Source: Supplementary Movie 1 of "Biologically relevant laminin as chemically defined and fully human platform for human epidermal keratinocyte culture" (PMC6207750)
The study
The authors culture primary human epidermal keratinocytes, isolated from adult surgical skin samples, on dishes coated with recombinant human laminins (basement membrane proteins) in a chemically defined, animal-free medium. They compare these cultures with the conventional method, in which keratinocytes grow on a feeder layer of irradiated mouse 3T3-J2 fibroblasts in serum-containing medium.

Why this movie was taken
It is part of a comparison of how keratinocytes behave on different laminin coatings. This one is described as single-cell migration on LN-421; companion movies show single cells on LN-511 and a colony on LN-421. It is a single greyscale panel of transmitted light that looks like phase contrast (the paper does not state the imaging method); there is no sign of a fluorescent marker. No feeder cells are used in the laminin system. Frame interval, total duration and scale are not given, and no clock or scale bar is visible in the frames supplied.

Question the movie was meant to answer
How do individual keratinocytes behave on LN-421 over time, and if they move, what is the pattern of the movement?

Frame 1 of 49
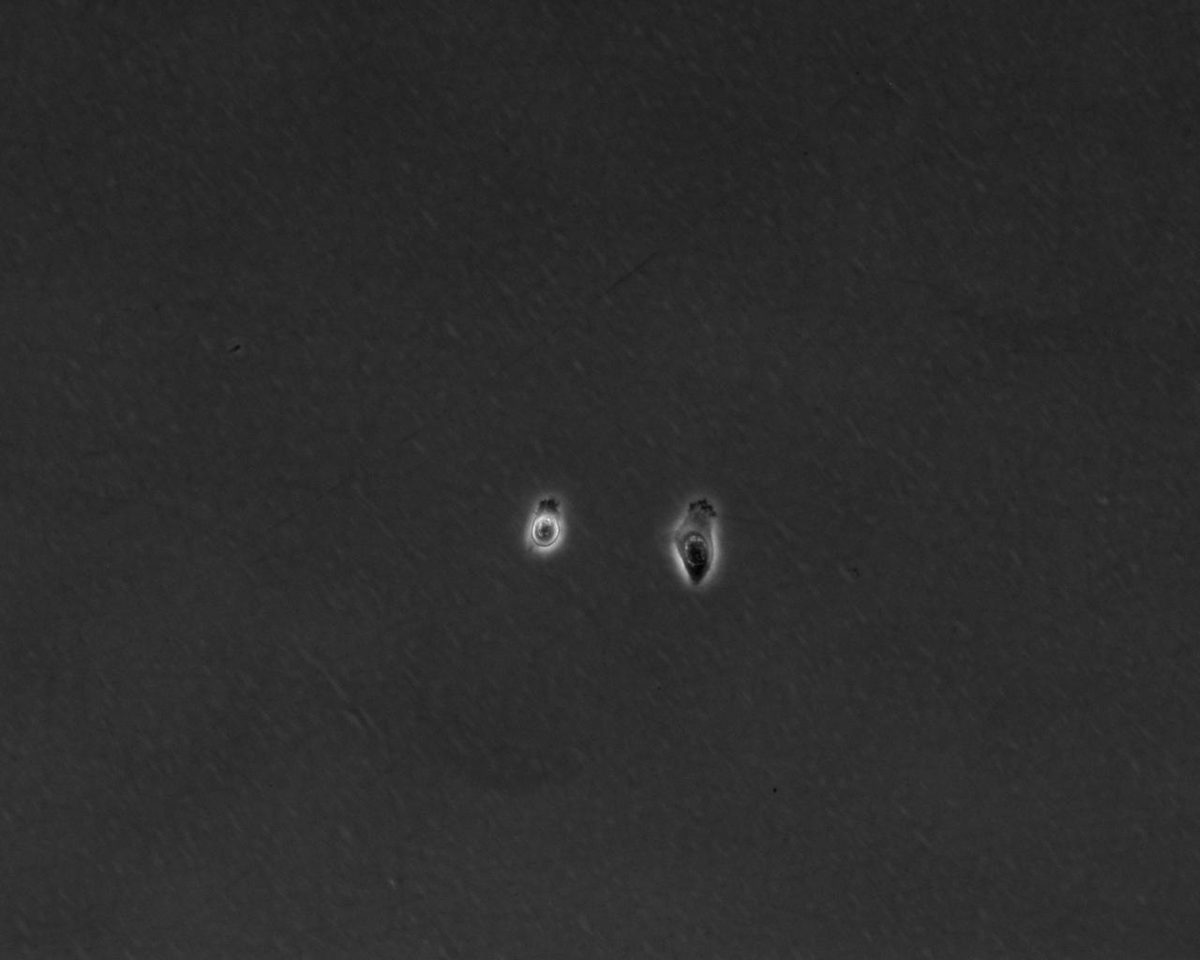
Two isolated human epidermal keratinocytes sit on LN-421, a laminin built from α4, β2 and γ1 chains, with no feeder cells and no neighbours in contact. In skin, basal keratinocytes grip basement membrane laminins mainly through integrins α3β1 and α6β4, the latter forming hemidesmosomes. To crawl, a keratinocyte pushes out an actin-driven lamellipodium, anchors it through integrins, pulls the body forward with actomyosin and releases its rear. The laminin isoform should affect how firmly it grips and how readily it moves, so the movie asks whether single cells on LN-421 travel, and whether their paths are persistent or wandering.

Both cells already look polarised rather than evenly spread. The smaller one has a compact, rounded body with a strong phase halo, meaning it is thick and only weakly spread, and a small, dark, ragged protrusion at one side. Its larger neighbour is elongated: a similar ragged edge borders a thinner, paler zone of cytoplasm, the granule-ringed nuclear region lies behind it, and the opposite end tapers to a point. The ragged edges are probably actin ruffles at the front, and the taper a trailing rear. A single frame cannot exclude a retracting edge, though, or show that either cell is moving.

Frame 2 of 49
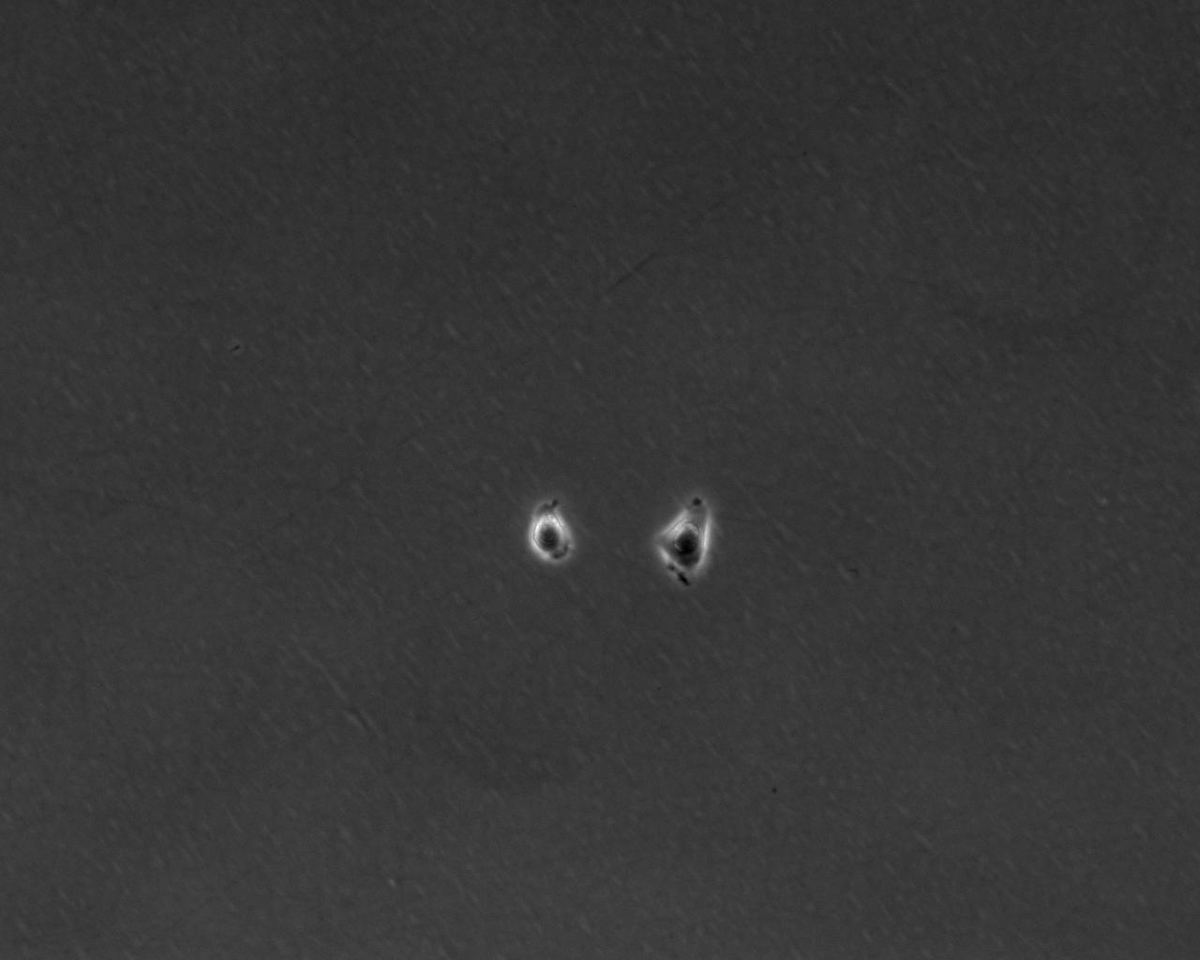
Both keratinocytes are re-polarising rather than travelling: each loses most of the ragged edge it had and builds a new one on roughly the opposite side, while its body shifts by much less than a cell length. In the smaller cell the old protrusion shrinks to a thin remnant and a dark lobe appears at the far side; its body, now darker inside a bright rim, has probably changed thickness or spread a little. The larger cell's broad ruffle narrows to a single knob, a dark ruffle-like edge forms near its former taper, and a pointed corner juts from its flank, turning the spindle into a triangle.

This corrects my guess that the ragged edges and taper marked a settled front and rear. Actin assembly, probably driven by local Rac activity, seems to be switching sites, with the old edges retracting. One interval cannot show whether this leads to a turn or just probing in place.

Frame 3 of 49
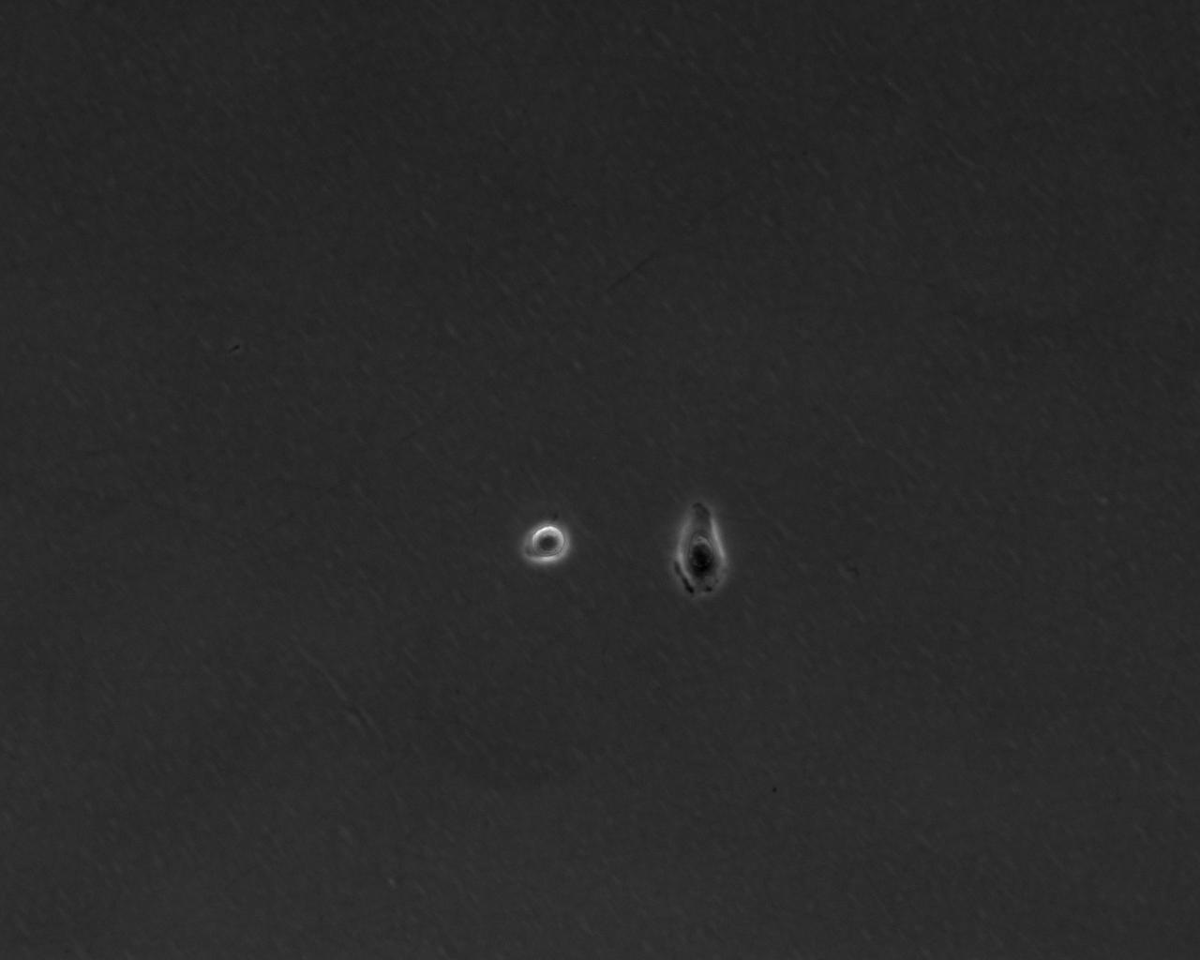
The two keratinocytes now diverge: the larger one consolidates its new front, while the smaller one abandons its own. In the larger cell, the dark ruffled edge beside the former taper persists and extends around that end, the pointed flank corner is absorbed, and the nuclear region shifts a fraction of a cell length toward the ruffles. The opposite tip barely moves, so the cell lengthens into a teardrop. This fits a front pulling on the laminin while the rear is still attached, probably with actomyosin drawing the nucleus forward. The reversal seen earlier therefore looks more like a real change of polarity than brief probing, though release of the rear is still to come.

The smaller cell has lost both dark protrusions and rounded up inside a bright rim, keeping only a thin skirt on one side. Its new lobe was transient. Cortical contraction with weakened adhesion is the likely cause; early mitotic rounding is possible, but nothing here shows division.

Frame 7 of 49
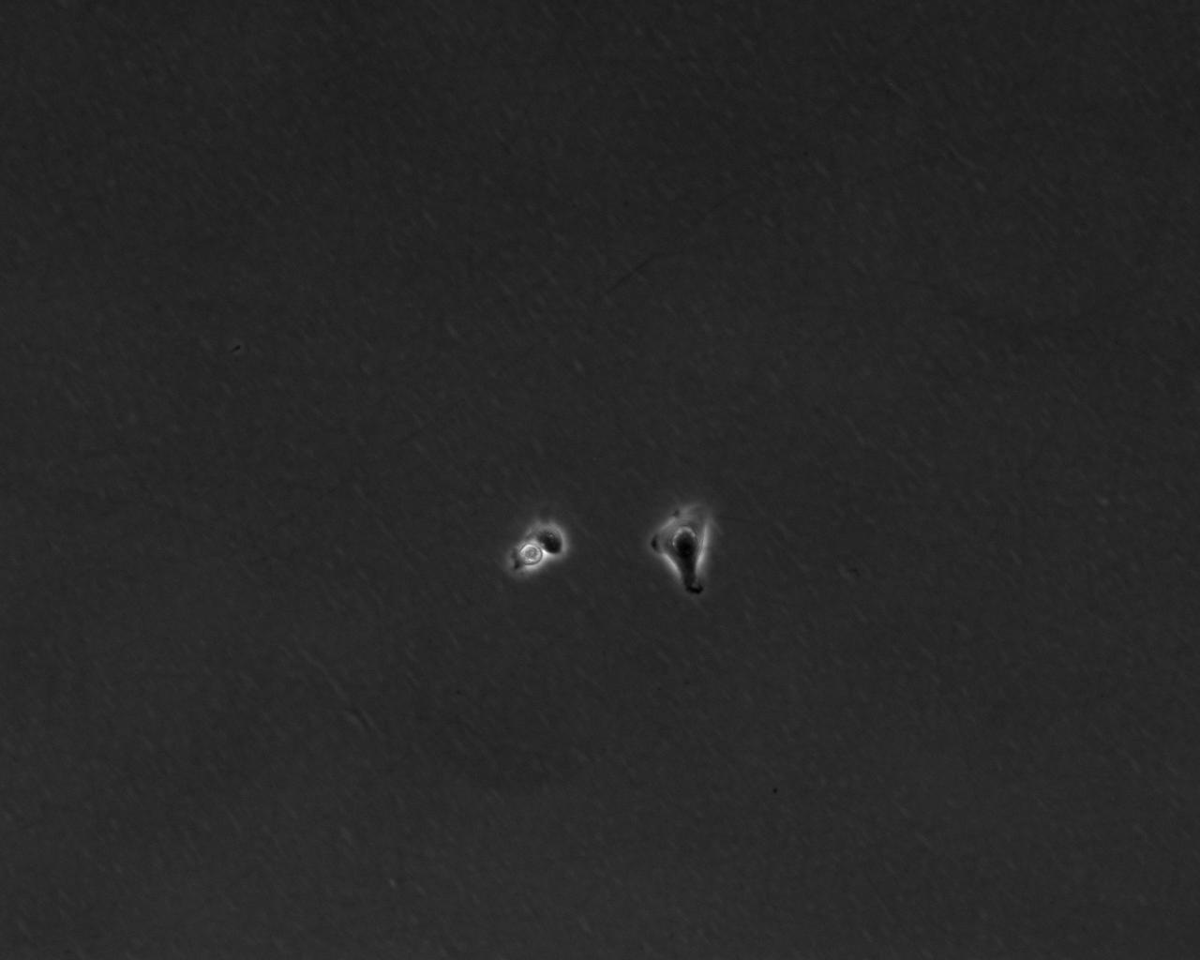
The smaller keratinocyte has divided: the rounding I put down mainly to contraction and weakened adhesion was mitotic entry. It becomes a smooth, phase-bright sphere as the cortex stiffens and most adhesions loosen, then cleaves into two touching daughters of similar size. Both soon put out small ragged protrusions at their outer ends, so they regain grip on LN-421 quickly. The pair then swivels, and one daughter is again compact and bright-rimmed while its sister is darker, so spreading is uneven. They stay in contact, perhaps through a midbody or new adhesions; neither can be resolved.

The larger cell did not keep the front I thought it had consolidated. After several changes of shape, it now has a broad, thin lamella with small ruffles on the side of its earlier tip, while the formerly ruffled end is drawn into a narrow tail with a dark knob, probably a still-attached rear. Its body has moved less than a cell length, so the protrusive machinery is active but directional persistence is low so far.

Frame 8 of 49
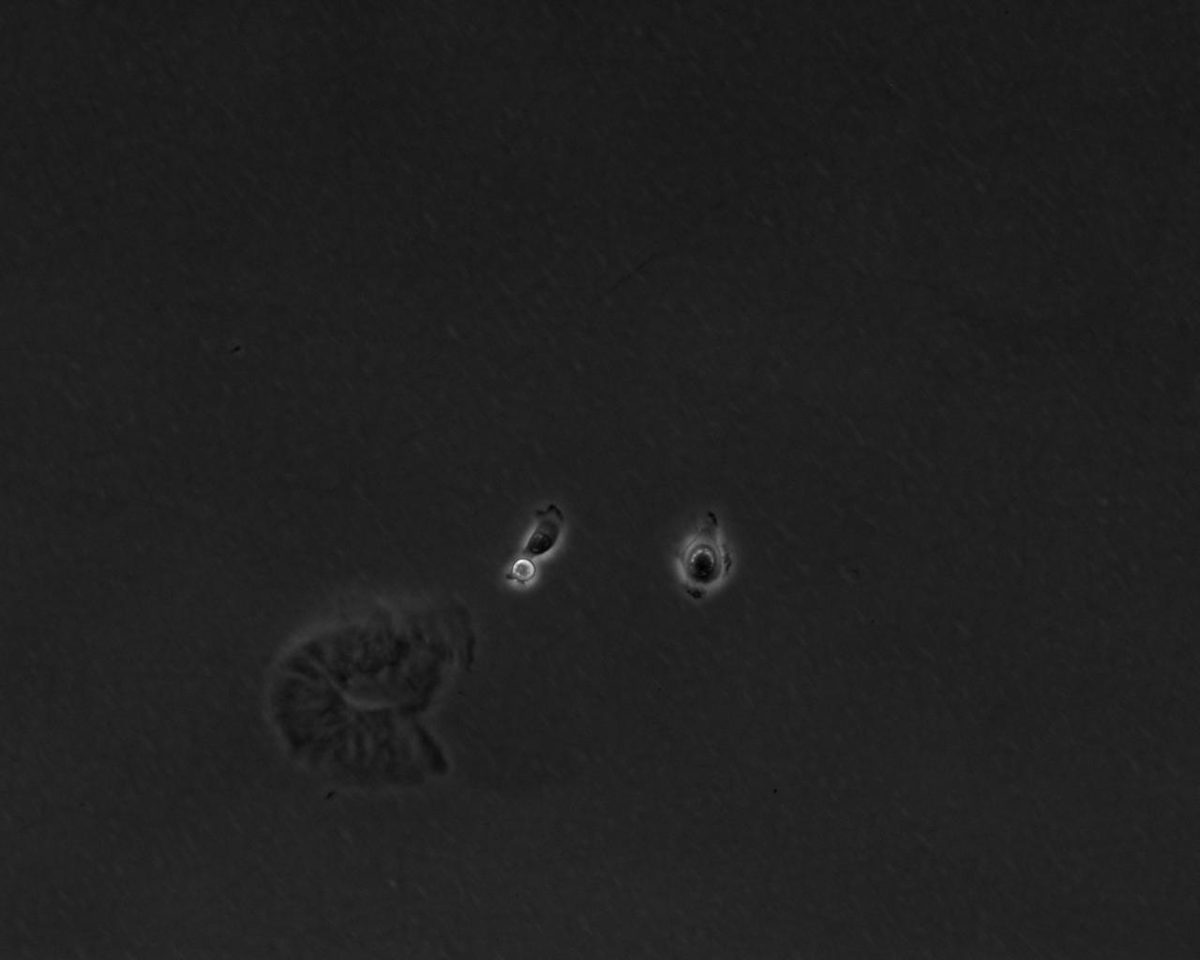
The two daughters are diverging in behaviour while still touching. The darker sister elongates and builds a ragged, probably actin-rich ruffle at the end facing away from the contact, while its inner end narrows toward its partner. The partner remains a small, phase-bright sphere with only a slight protrusion, so it is still poorly spread. This outward polarity would fit protrusion being suppressed at the contact, and perhaps post-mitotic separation, but the link between them has not visibly parted.

The larger keratinocyte reverses again: its broad lamella collapses to a thin projection, and its nuclear region moves toward the dark knob, which stays almost in place. That corrects my reading of the knob as a trailing rear; it more likely marked an anchored or protruding end toward which the body was pulled. Small ruffles at both ends and on one flank suggest competing fronts, consistent with low persistence.

The large, blurred shape nearby is probably out-of-focus floating material, not a third spread cell.

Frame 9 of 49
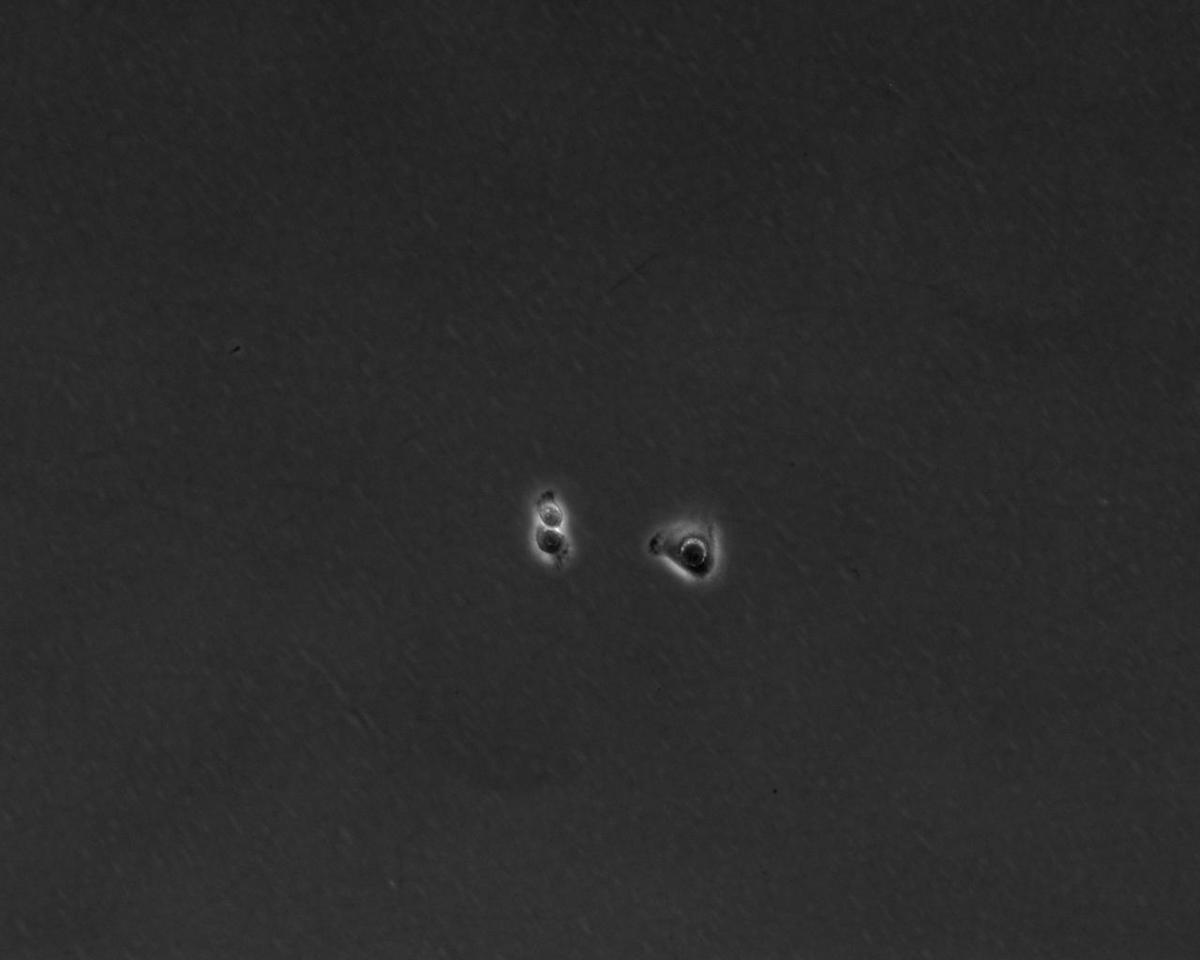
The daughter pair moves as a unit while still joined, shifting about one daughter-cell diameter in the direction of the ruffle the darker sister had extended. If positions were kept, that sister led and shortened into a rounder, brighter body, while its formerly spherical partner was drawn along, darkened and grew a ragged protrusion at its outer end. Front traction plus contraction through a persisting link would explain this, but the sisters could have swapped places between frames. Outward protrusions at both ends again fit suppression of protrusion at the contact; my suggestion of imminent separation gains no support.

The larger keratinocyte turns roughly sideways, losing the dark knob and most of its opposite projection, and spreads a thin lamella with a ruffled tip toward the pair. Its nuclear region moves only a fraction of a cell length, so the knob was not a lasting anchor. Facing the pair may be chance, given its frequent reversals.

The blurred shape has vanished, supporting floating material.

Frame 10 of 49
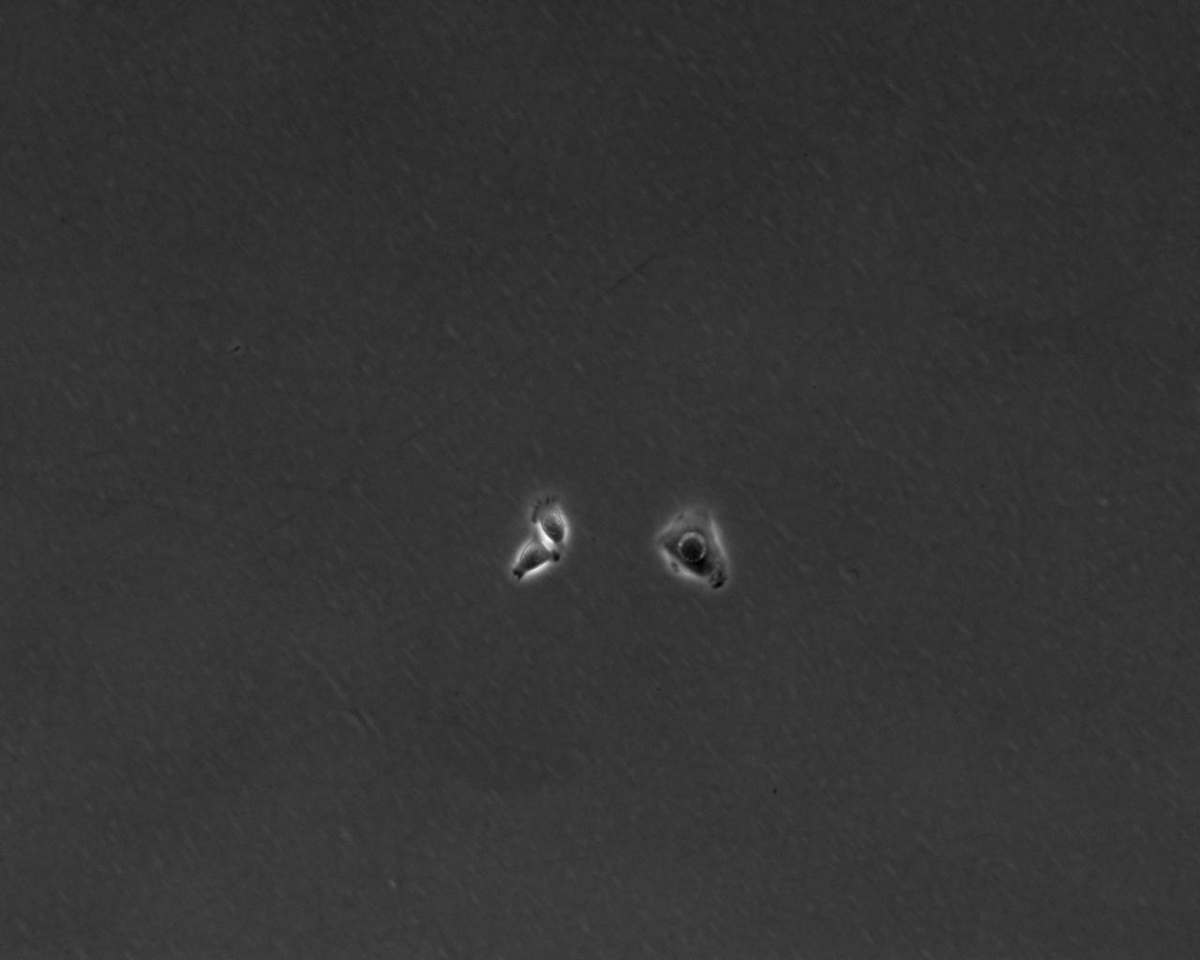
Both daughters are now gripping and spreading on LN-421: each has gone from a rounded body to a spindle, so adhesion is recovering from mitosis in both. One sister broadens its outer protrusion into a ragged fan, yet its body shifts back from that fan by roughly half a daughter-cell diameter, so the new front widens without pulling the cell forward. The other swings sideways by roughly a daughter-cell diameter, bending the pair, and grows a new dark tip away from its partner. A dark knob beside the contact lies almost where this sister's previous protrusion was, so the old front has probably become its rear, though the knob could belong to the other sister. The outer fronts still fit suppression at the contact, but the knob makes that less clear-cut. The sisters remain touching, with fronts pointing in different directions.

The larger keratinocyte withdraws the ruffle facing the pair, spreads a thin lamella along its flanks and builds a ruffled knob on the opposite side. Its nucleus hardly moves, so this is another polarity switch without travel and argues against attraction toward the daughters.

